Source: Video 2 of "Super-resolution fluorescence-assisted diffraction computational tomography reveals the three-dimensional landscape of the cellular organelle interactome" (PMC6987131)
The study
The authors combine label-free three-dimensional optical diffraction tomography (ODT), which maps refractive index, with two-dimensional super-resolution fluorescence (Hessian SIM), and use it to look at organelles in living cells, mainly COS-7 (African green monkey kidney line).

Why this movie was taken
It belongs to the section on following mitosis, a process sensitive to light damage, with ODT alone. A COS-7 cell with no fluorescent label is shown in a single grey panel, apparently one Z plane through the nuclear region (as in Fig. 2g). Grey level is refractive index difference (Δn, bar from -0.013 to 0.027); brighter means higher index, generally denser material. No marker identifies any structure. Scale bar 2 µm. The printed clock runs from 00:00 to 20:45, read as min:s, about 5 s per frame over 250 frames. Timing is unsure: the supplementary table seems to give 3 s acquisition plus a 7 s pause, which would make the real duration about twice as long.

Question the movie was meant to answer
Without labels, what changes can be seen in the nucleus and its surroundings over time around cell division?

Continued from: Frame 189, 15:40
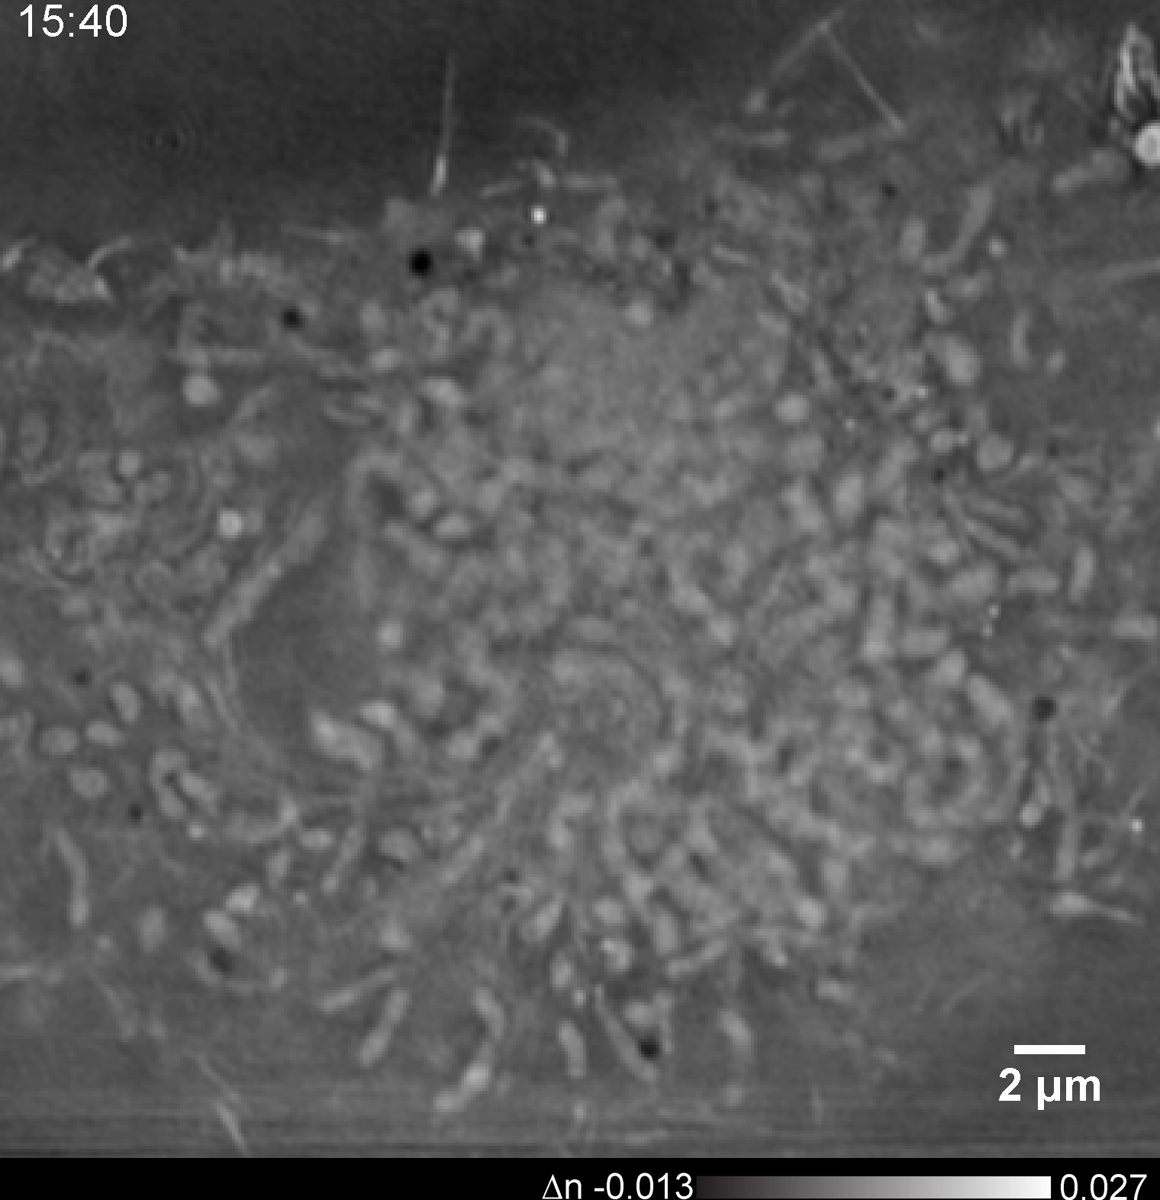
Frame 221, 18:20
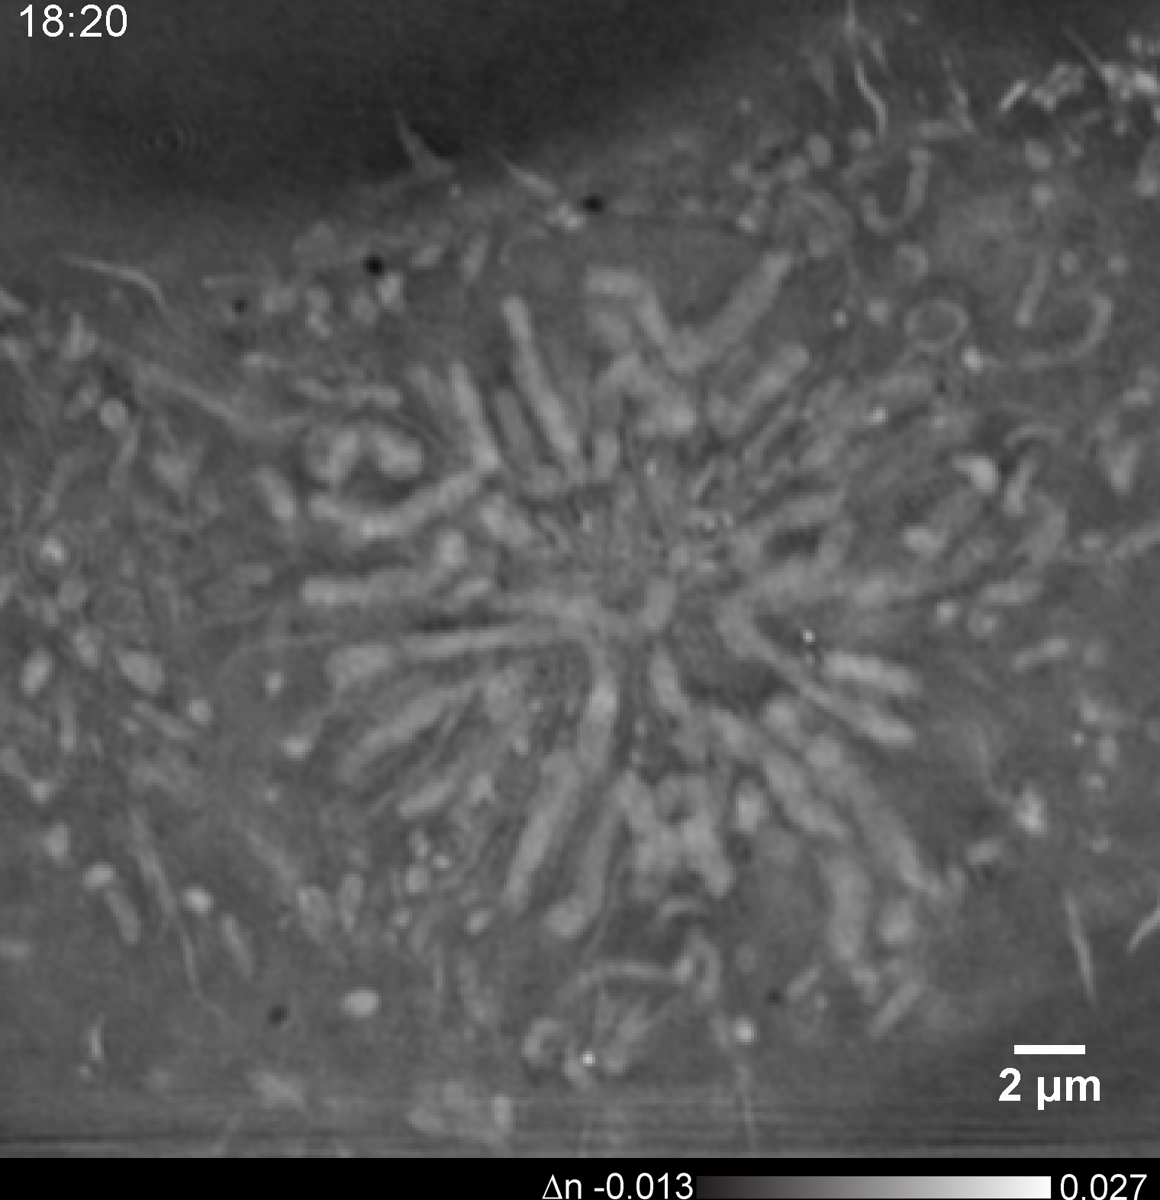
The cell has arranged its chromosomes into a prometaphase rosette around a common centre, which firmly identifies the worm-like bodies as chromosomes. The last low-index pocket of nucleoplasm fills in by about 16:05, when chromosomes are still short and tangled. From 16:35 longer ones align toward the middle, the left side becoming radial by 17:00–17:25 and the lower right only between 17:55 and 18:20. Several are V-shaped, with the bend inward and arms 6–8 µm long trailing outward. In other cells such a rosette is built as dynein draws kinetochores poleward along the sides of microtubules (PMC5832872), while chromokinesins and growing microtubule ends push the arms away. Fine fibres near the centre are probably spindle bundles.

The centre lies about 3–4 µm above the earlier aster's apex, so that aster may have moved, or the rosette surrounds a spindle seen nearly end-on; no second pole is identifiable.

The nucleolar haze shrinks and is largely gone by 17:25, completing its dispersal. Most mitochondria-like rods remain outside the rosette. Above the rosette, the ragged outer edge of the cytoplasm becomes a smooth curve, which could be the margin thickening and rounding up for mitosis, although one plane cannot prove it.

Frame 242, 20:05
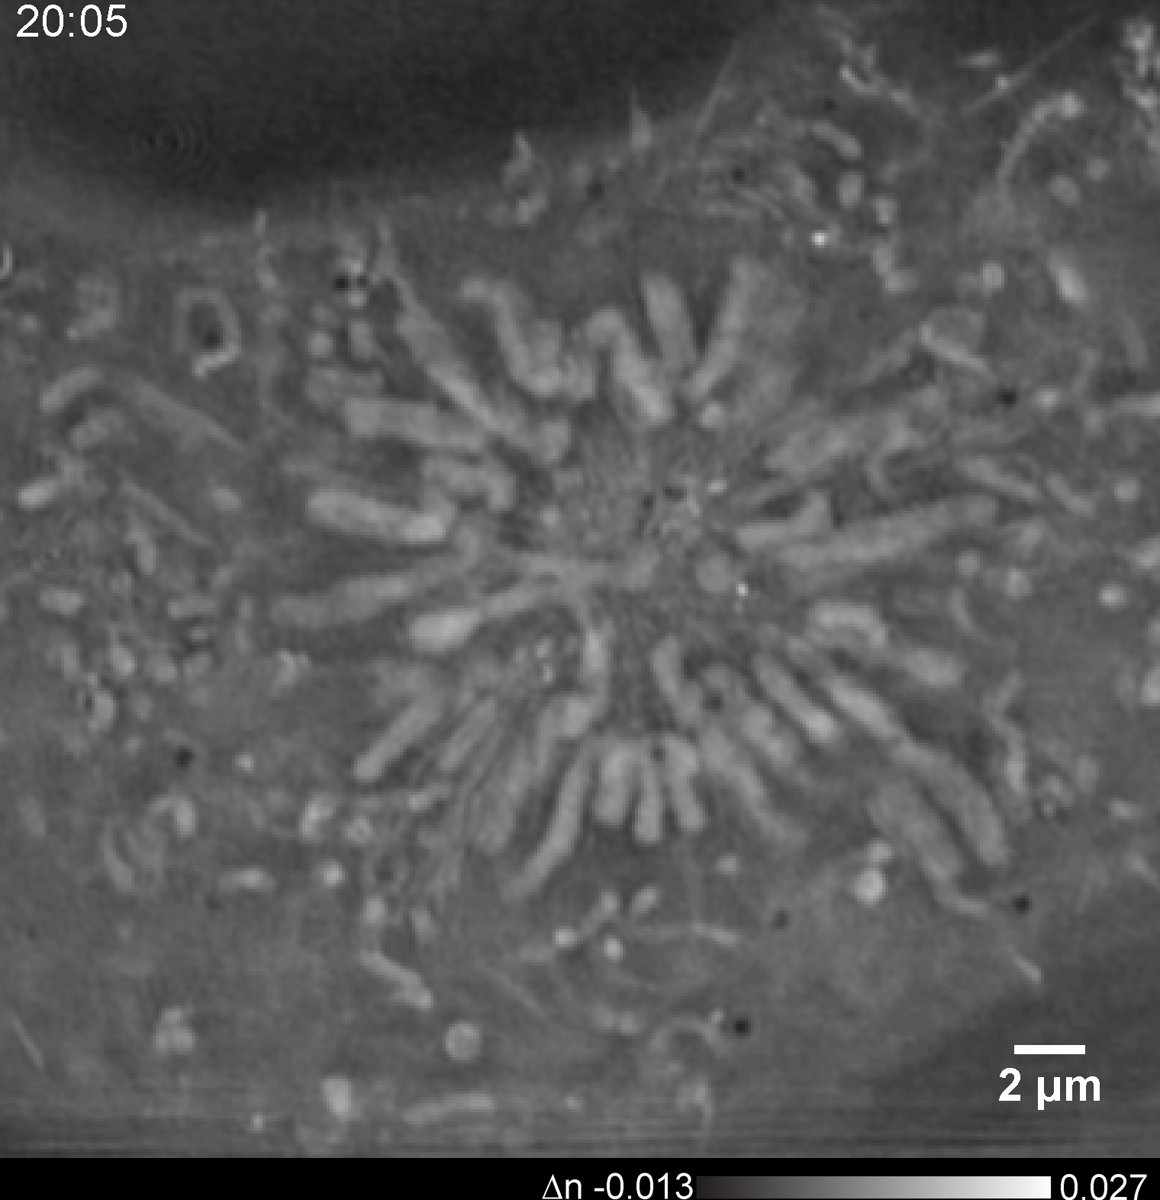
The cell is tidying its prometaphase rosette into a more even ring of chromosomes, still without a plate or sister separation. At the lower edge, an overlapping clump becomes a row of short, parallel rods between 18:40 and 19:10 and then stays ordered. The large V near the right of centre shortens to a small rounded body, while its low-index neighbour space fills with radial arms. These chromosomes have probably been reoriented by kinetochore microtubules and arm-pushing forces, though tilting out of the plane would also shorten them.

Fine texture fills the core and thin parallel fibres run between lower-left chromosomes, so a spindle seen nearly end-on, ringed by chromosomes as in other cells' prometaphase, now looks likelier than a single aster. The poles remain unseen.

A V-shaped chromosome left of centre keeps its inward bend, so congression is not uniform. The whole rosette drifts up by roughly 1 µm, and mitochondria-like rods stay mostly outside it.

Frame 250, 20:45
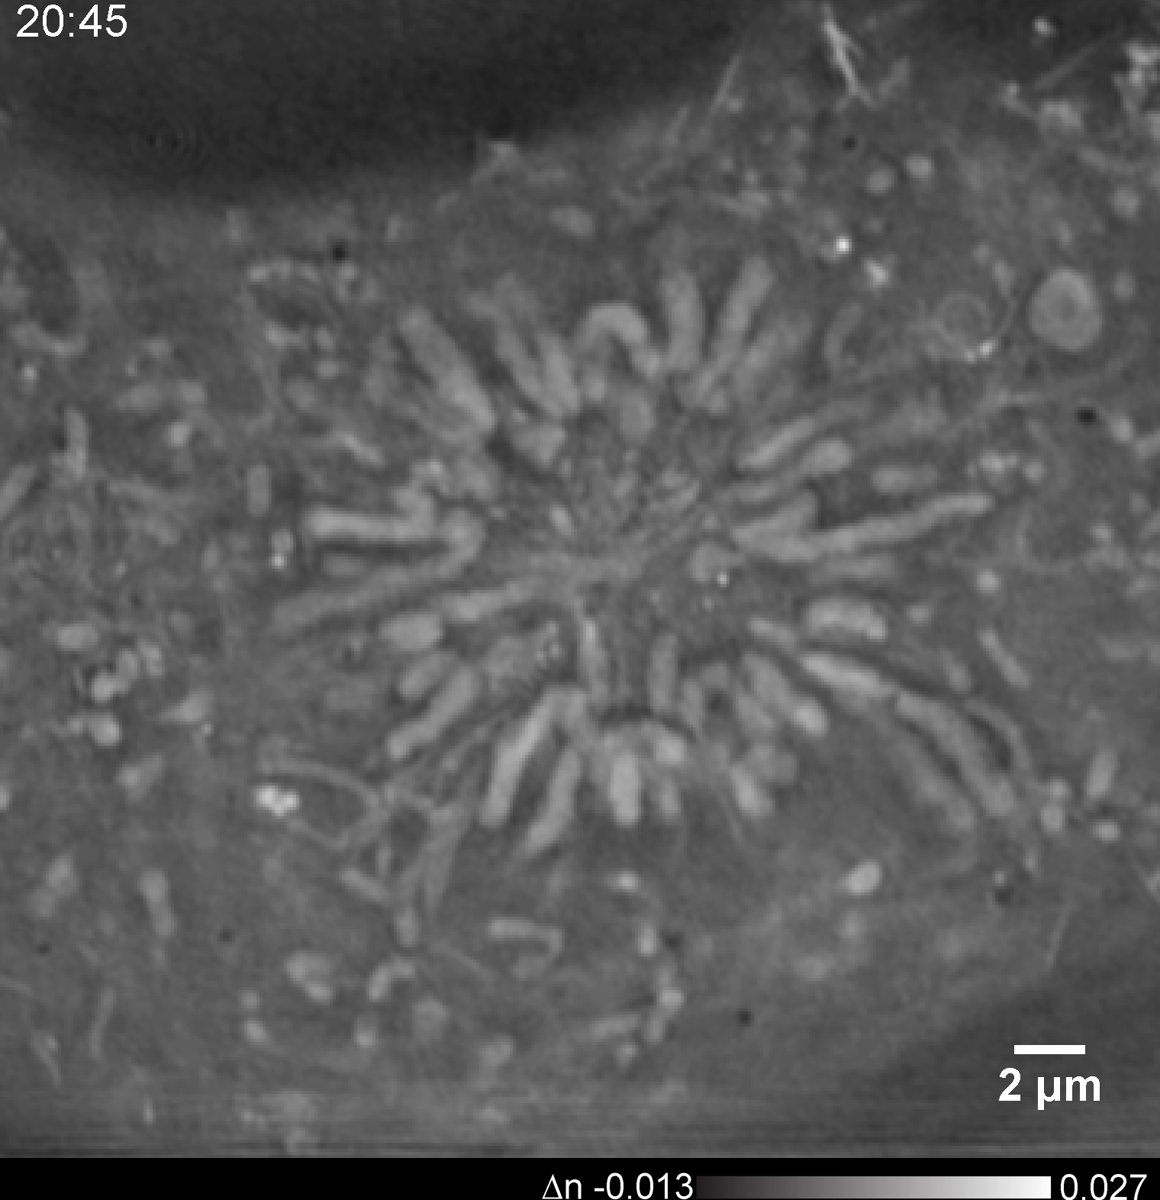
The cell keeps its chromosomes in the prometaphase ring and makes only local adjustments over these 40 printed seconds. Left of the centre, a long chromosome's inner end bends into a clear hook by 20:20, and by 20:45 it lies against the rod above, forming an inward-pointing V. Centromere pulling with trailing arms would explain this, although two overlapping chromosomes would look similar. At the top, an already arched chromosome keeps its bend outward, so not every arm trails. The lower-right arms retreat inward by about 1 µm, and the ordered lower row overlaps again, through chromosome movement or tilt.

The textured core stays free of large chromosomes, which still fits spindle microtubules seen nearly end-on, but the poles remain unseen. Mitochondria-like rods remain outside the ring.

The movie ends without a proven metaphase plate, sister separation or cell division. Refractive index alone has followed nuclear turning and infolding, chromatin condensation, envelope breakdown, nucleolar loss and chromosome arrangement, while motors and microtubules remain inferred.

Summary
This COS-7 cell goes from a closed nucleus to prometaphase. Between 00:00 and 03:45 it turns the nucleus clockwise by about a quarter turn, in bouts, then mainly slides and dents it. Cytoskeletal forces, probably dynein on microtubules with actin, would explain this; in other mammalian cells dynein and kinesin-1 load onto the nuclear pores in G2 (PMC2850381). Upper-left notches at 03:10 and 06:15–06:55 and a right-hand dent at 07:00 relax, like the reversible dents of late G2 and early prophase in HeLa cells (PMC10338514). A lower-left fold that begins by 10:10 instead deepens to over 5 µm by 14:10. Fibres converge on its apex, suggesting a centrosome with its microtubules.

Inside, chromatin condenses: dense rods multiply while the nucleoplasm between them falls in index (12:25–14:10). Between 14:30 and 14:35 the envelope opens on the side away from the fold, and the loss spreads, so nucleoplasm and cytoplasm mix; a last pocket of nucleoplasm fills by about 16:05. The last nucleolar haze is largely gone by 17:25. The freed chromosomes form a radial ring by 18:20, many with arms outward, as expected when microtubules hold centromeres and push arms away. To 20:45 the cell only adjusts this ring. Times are printed; real durations may be about double.

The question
The movie answers it partly. Without labels, it clearly shows a closed nucleus with nucleoli (00:00, 05:20), condensed chromatin and a deep infolding (14:10), envelope loss (14:35–16:05) and individual chromosomes in a prometaphase ring (18:20–20:45). Around the nucleus, mitochondria-like rods and vesicles shift, fibres fill the infolding, most rods stay outside the ring, and the upper cell margin becomes smooth and curved, perhaps as the cell rounds up.

The onset of prophase is less clear, because condensing chromatin, dispersing nucleoli and a changed slice look alike between 07:50 and 11:35. Centrosomes, motors and spindle poles are inferred. No proven metaphase plate, sister separation or cytokinesis appears, so the movie covers entry into mitosis but not division itself.

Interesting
1. The cell turns its nucleus by about 90° before 03:45 and only about 20–25° more by 10:10, when the lasting fold appears. Centrosomal microtubules anchored at the envelope might change from turning the nucleus to folding it. The order is clear, but rotation mostly ends some six printed minutes before the fold, so the link is a guess. Label tubulin, centrosomes and lamin, then inhibit dynein acutely and measure rotation and fold depth.

2. The nucleoli disperse out of step: the left and right ones break up before envelope breakdown, while the largest remains as haze until about 17:25. Size or ribosomal gene activity might set the delay. I am moderately sure, since one plane can lose a nucleolus by tilt. Image whole volumes with labelled fibrillarin and RNA polymerase I.

3. The low-index vesicles fall from about eight in this plane in the first two printed minutes to two or three after about 12:30, before the envelope breaks down. The cell might reduce macropinocytosis or disperse endosomes as it enters mitosis. I am unsure, because the cell changes shape and vesicles may leave the plane. Count them in full volumes with fluorescent dextran, comparing mitotic and interphase cells.

